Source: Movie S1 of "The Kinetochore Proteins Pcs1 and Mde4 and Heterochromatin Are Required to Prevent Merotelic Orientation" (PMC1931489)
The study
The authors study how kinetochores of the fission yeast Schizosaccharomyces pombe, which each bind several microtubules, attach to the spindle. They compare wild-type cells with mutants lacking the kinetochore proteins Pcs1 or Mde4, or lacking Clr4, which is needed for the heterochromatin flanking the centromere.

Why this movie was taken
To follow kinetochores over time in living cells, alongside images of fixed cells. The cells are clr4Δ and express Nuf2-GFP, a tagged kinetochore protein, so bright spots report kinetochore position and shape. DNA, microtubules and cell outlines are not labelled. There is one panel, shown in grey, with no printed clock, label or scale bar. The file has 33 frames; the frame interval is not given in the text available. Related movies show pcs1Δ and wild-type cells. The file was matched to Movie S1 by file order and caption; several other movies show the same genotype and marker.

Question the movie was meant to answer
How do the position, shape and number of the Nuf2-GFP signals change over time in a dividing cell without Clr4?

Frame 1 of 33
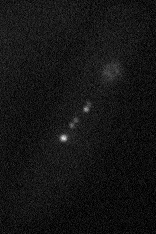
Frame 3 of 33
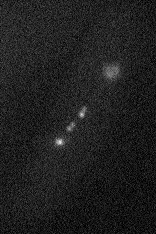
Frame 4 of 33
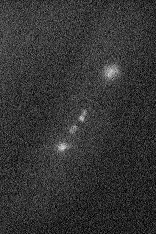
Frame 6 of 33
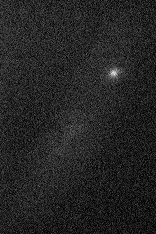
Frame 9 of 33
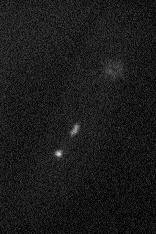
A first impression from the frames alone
Spindle elongation seems to speed up in steps as each laggard leaves. By-eye positions on the contact sheets suggest three regimes. Cluster separation grew by about 3% of its starting value per frame with both laggards present (frames 1-10), about 5% with one left (10-16) and about 6% after both had gone (16-23). It was slowest around frames 7-10, when the laggards were drawn into one bar, and the first faster step coincides with the first departure (10-11). The notes' two-part split hides this order. Inference: fibres holding merotelic kinetochores from both poles could add drag on midzone sliding, with each release removing some. In other merotelic systems a mechanical link between laggards and spindle elongation has been discussed. Ordinary anaphase B acceleration, changing tilt and the far cluster's defocus could give the same trend, and this is one cell.

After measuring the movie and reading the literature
Spindle lengthens faster once stragglers are gone
In one dividing yeast cell the spindle lengthened about twice as fast after two straggling chromosomes had joined a pole as before, but the speed-up could be gradual rather than stepwise, and it did not follow straggler departure consistently in the other cells filmed.

The deciding tests, labelled poles in three dimensions, many cells aligned to release, and cutting the laggard's fibres, cannot be run on these files. Cause is untested.

When a fission yeast kinetochore is held by microtubules from both poles, its chromosome lags in anaphase while the spindle keeps lengthening. The first reader proposed that in this clr4 mutant cell the spindle sped up in steps, once as each of two laggards left.

The numbers hold in this one cell. Cluster separation grows from 5.3 um to 10.6 um by frame 23. With 30 s frames the rates are 0.30 um/min with two laggards, 0.51 with one and 0.65 with none. Plausible tilt and depth drift do not change the order. The laggards are drawn into one bar at frame 9; the first has merged with the pole by 12 and the second by 17.

The steps are not established. A smooth accelerating curve fits as well as bends at frames 10 and 16 once the bend positions are counted, and the best single bend is at 12. The rate roughly doubles around the first departure (about 2.7 standard errors), but the change at the second is about one. After frame 23 the spindle slows with no laggard in sight.

The other movies do not repeat it, 0 of 5. The wild-type cell, without laggards, rises from 0.49 to 0.68 um/min. A pcs1 cell accelerates from 0.36 to about 0.9 um/min, much of it before its laggard arrives. One clr4 cell runs at 0.5-0.6 um/min with a split laggard, slows while it remains, and gains nothing when it arrives. In another clr4 cell speed rises after a split kinetochore rounds up away from the pole. That single event hints that loss of a two-sided attachment, rather than arrival, might matter.

This cell was slow while two stretched laggards were present: 0.35 um/min at 5-6 um, against 0.51-0.68 in 5 of 5 others. Three of those also carried laggards, so laggards alone do not explain it.

Slowed elongation in such mutants is not new. The source's Discussion takes it as known, and its methods cite Pidoux and colleagues, titled for this effect. I could not open that paper, so whether it aligned speed to departures is unchecked. The source's Fig 6B and Fig S8 are stills without length plots.

I judge the trend real in this cell, a step per laggard unproven at about one in eight, and the general link already known.

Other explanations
1. Stepwise drag release, one step per laggard (about 13%). For: ordered rates; a local rise at the first departure; in mmc5 the 7-frame rate is lowest (about 0.40 um/min) near frame 19, when the kinetochore is split, and rises to about 0.78 at frame 29, after it becomes a single dot at 26 (Fig S8A single at 12:30). Against: no model preference; no clear step at the second departure; mmc3 rises from 0.36 to about 0.6 um/min before its laggard reaches the pole at 17-18 and keeps rising to 0.9; mmc4 runs at 0.52-0.60 um/min with a split laggard, slows from about frame 21 with it still there, and shows no speed-up when it arrives near 66, when the clusters are closing in.
2. Ordinary anaphase B acceleration unrelated to laggards (about 27%). For: the wild-type cell goes from 0.49 to 0.68 um/min. Against: smaller rise, and this cell is slowest at 5-7 um.
3. Projection or defocus artefact (about 5%). Simulated tilt and z drift do not remove the trend; true depth is unknown and the far ring weakens after frame 20.
4. Reverse causality: faster midzone sliding pulls laggards free. Not separable at 30 s sampling; counted within the leading account.

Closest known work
Nearest paper opened: PMC1931489 (source). Same cell; takes slowed elongation in laggard mutants as prior knowledge. Left as new: only the timing of speed against each departure, which is not established here.
Pidoux et al. 2000 J Cell Sci 113:4177, 'Live analysis of lagging chromosomes during anaphase and their effect on spindle elongation rate in fission yeast' (no PMC id found, not opened; cited): by title the same subject. Whether it aligned speed to departures was not checked.
Courtheoux et al. 2009 J Cell Biol, Ase1/PRC1-dependent spindle elongation corrects merotely (not opened; a guessed id failed): by title the reverse link.
PMC5192431 (Anaphase B review; passages): cites both for elongation helping correct attachment errors; no step result in passages read.
PMC6765184 (passages): wild-type maximum anaphase A elongation 0.31 um/min; at 36 C in klp5 mutants, faster anaphase A elongation accompanies lagging, a different relation.
PMC10823497 (opened): wild-type three-phase elongation with speed set by temperature; no laggard alignment.
PMC5966435, PMC8629432 (search results only): human merotelic or lazy kinetochores; no spindle-speed steps in the openings shown.

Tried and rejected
Drift: removed by using distances. Repeated frames: none, all consecutive frames differ. Tilt and z drift: simulated, order kept. Step versus smooth models: no preference. Speed matched by spindle length across six movies. Departures inspected in mmc3 and mmc5: no consistent step at arrival. Not done: no formal release-aligned average; mmc6.avi (clr4) not opened because of the five-movie limit; mmc7 tracked only to frame 33, before its far cluster blurred, so its later departures were not tested. A first tracking script failed on a syntax error and was rerun. Nine searches did not return Pidoux 2000 or Courtheoux 2009.

